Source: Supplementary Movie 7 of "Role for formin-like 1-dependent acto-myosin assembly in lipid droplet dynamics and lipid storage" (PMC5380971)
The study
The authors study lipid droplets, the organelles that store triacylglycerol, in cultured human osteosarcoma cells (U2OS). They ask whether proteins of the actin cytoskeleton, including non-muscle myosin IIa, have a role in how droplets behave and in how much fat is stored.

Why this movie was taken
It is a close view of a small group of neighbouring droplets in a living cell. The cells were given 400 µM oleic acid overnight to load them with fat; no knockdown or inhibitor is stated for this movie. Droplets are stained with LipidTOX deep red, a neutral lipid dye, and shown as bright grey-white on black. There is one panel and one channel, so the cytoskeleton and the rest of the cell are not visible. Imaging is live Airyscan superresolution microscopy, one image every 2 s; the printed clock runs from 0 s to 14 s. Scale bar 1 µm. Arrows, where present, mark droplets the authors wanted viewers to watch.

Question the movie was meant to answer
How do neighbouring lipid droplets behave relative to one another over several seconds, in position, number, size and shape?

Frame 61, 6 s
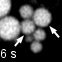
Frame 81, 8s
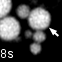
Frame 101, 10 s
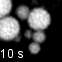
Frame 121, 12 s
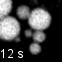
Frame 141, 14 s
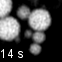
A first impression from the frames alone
The merged droplet holds more fat than its two visible parents, and blur would not explain the excess. Seen: by eye on the contact sheet, parents about 1.65 and 1.25 µm wide become a round droplet about 1.9-2.0 µm wide that keeps its size to 14 s and looks at least as bright as its larger parent. Known: pooled spheres conserve the sum of cubed diameters, which predicts about 1.8-1.9 µm. Subtracting the same edge blur from every diameter makes the relative excess larger. The notes also treated in-plane signal conserved within 2% as support for pooling, but equatorial sections of uniform brightness should lose about a fifth of their summed area on pooling. Conserved in-plane signal therefore also hints at fat hidden from this plane. Inference: a parent was cut well off its equator, or an unseen third droplet joined. A large partner truly about 1.86 µm wide, cut about 0.4 µm from its equator, would supply the volume and put the pair close to contact out of plane, despite the 0.11-0.14 µm gap seen in plane.

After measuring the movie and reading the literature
Merged fat droplet looks slightly too big
In one filmed fusion of two fat droplets the product looks about a fifth too large in volume; blur explains part of this, and a single image plane cannot show whether the remaining tenth or so is real extra fat or a sizing error.

The test that would settle this, a z-stack through the fusion, does not exist for this movie, and there is one event. Within that limit the reader's measurement holds: parents of 1.61 and 1.22 µm become a stable 1.93 µm droplet, 20% more apparent volume, with in-plane signal conserved within 2%. Three of four unfused neighbours keep their radius within 1.5%, so field-wide refocusing and fitting noise do not explain it.

The reader's reasoning about blur is half right. Blur does not account for everything, but correcting it does not enlarge the excess. A thick optical slice shrinks and dims small spheres most, so allowing for it lowers the excess to about 13%, or 10-15% over the better-fitting optical assumptions. A simulated fusion that conserves volume exactly already looks 5-8% too large. The reader was right that equatorial slices should lose signal on pooling: 0.83-0.93 predicted, 1.01 measured.

What is left is 3-5% of diameter. The fourth neighbour, upper-left, shows how large a single-plane error can be here. It lost about a fifth of its apparent volume in the same 2-s step, yet in four of four later images it fits better as nearly the same droplet moved 0.3-0.4 µm in depth; before fusion, a 0.3 µm shift is rejected in three of four images and neutral in one. So depth motion accompanied the fusion for one neighbour. That the fusing droplets were mis-sized for the same reason is inference.

Several results oppose it. Moving either or both parents out of plane reduces the excess but always worsens the fit; this includes the reader's 0.4 µm geometry. Flattening the product is worse in four of four images. Parents 10% taller than wide halve the excess at little cost in two of four images. Heavier-tailed blur changes nothing. Quiet droplets in another movie usually vary only 2-2.5%. A third droplet leaves no trace in eight of eight residual maps, though one hidden in depth would not. The product lies closer to the larger parent than mass balance predicts, which contact with neighbours could equally cause.

The source paper plots this event in Supplementary Fig. 4f; its areas, read by eye, imply about 17% excess, undiscussed in the passages read. The nearest paper opened, PMC3009727, found volume conserved over 60 fusions. I judge two-droplet fusion with single-plane sizing error at about 60%, and a hidden third droplet at about 13-15%. The label artefact is that judgement, not a demonstration.

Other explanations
(a) Large parent cut about 0.4 µm off its equator (the reader's geometry), about 10%, included in the 60%. For: ratio 1.02-1.05. Against: brightness; fit worse, although the same type of test accepts a depth shift of the upper-left neighbour. (b) Hidden third droplet, about 15%. For: residual 10-15% in 1 event; signal ratio 1.01 against 0.83-0.93 predicted; product lies 0.12-0.17 of the way to the small parent against 0.31-0.34 expected, which also fits contact with neighbours. Against: no third object in 8 of 8 residual maps, both small neighbours persist; one hidden in depth would be missed. (c) Product flattened, about 5%: 10% flattening gives 1.046, but fits worse in 4 of 4 images. (d) Lipid taken from the upper-left neighbour, about 4%: its apparent loss would cover about 40% of the excess (arithmetic), but the depth shift fits better in 4 of 4. (e) Display contrast: gamma 0.7 leaves 1.13-1.16, so it does not explain it. The rest, about 16%, is undecided.

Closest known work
Nearest: PMC3009727 (passages opened). Same: parent and product volumes compared from xy diameters; over 60 adipocyte fusions volume was conserved (slope 1). It cites an earlier criterion allowing the product up to 50% excess and shows that planes can mislead about fusion. Differs: chemically triggered fusion with about 100 s merging, radii at the largest diameter. Left as new: only that this 1 event in oleate-fed U2OS cells shows an unexplained 10-15% single-slice excess. PMC9989828 (passages opened): Cidec-driven transfer over minutes, not abrupt merger. PMC12692553, PMC10663520, PMC3237475 (abstract openings only): coalescence barrier, SNARE-mediated fusion, FSP27 clustering and fusion; no volume excess mentioned in what was read.

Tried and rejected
Whole-field refocus: rejected, 3 of 4 neighbours keep their radius within 1.5%, although B gains 8% volume in the 3D fit. Fit noise: rejected, about 1% radius scatter. In-plane or axial blur alone, including two-part axial blur: residual stays. Flattened product: worse in 4 of 4 images. Parents off-plane: worse fits. Third object in residuals: none in 8 of 8 maps. Product position as a mass balance: inconclusive, neighbours touch it and drift differently. A check returned no output and was repeated as a check.

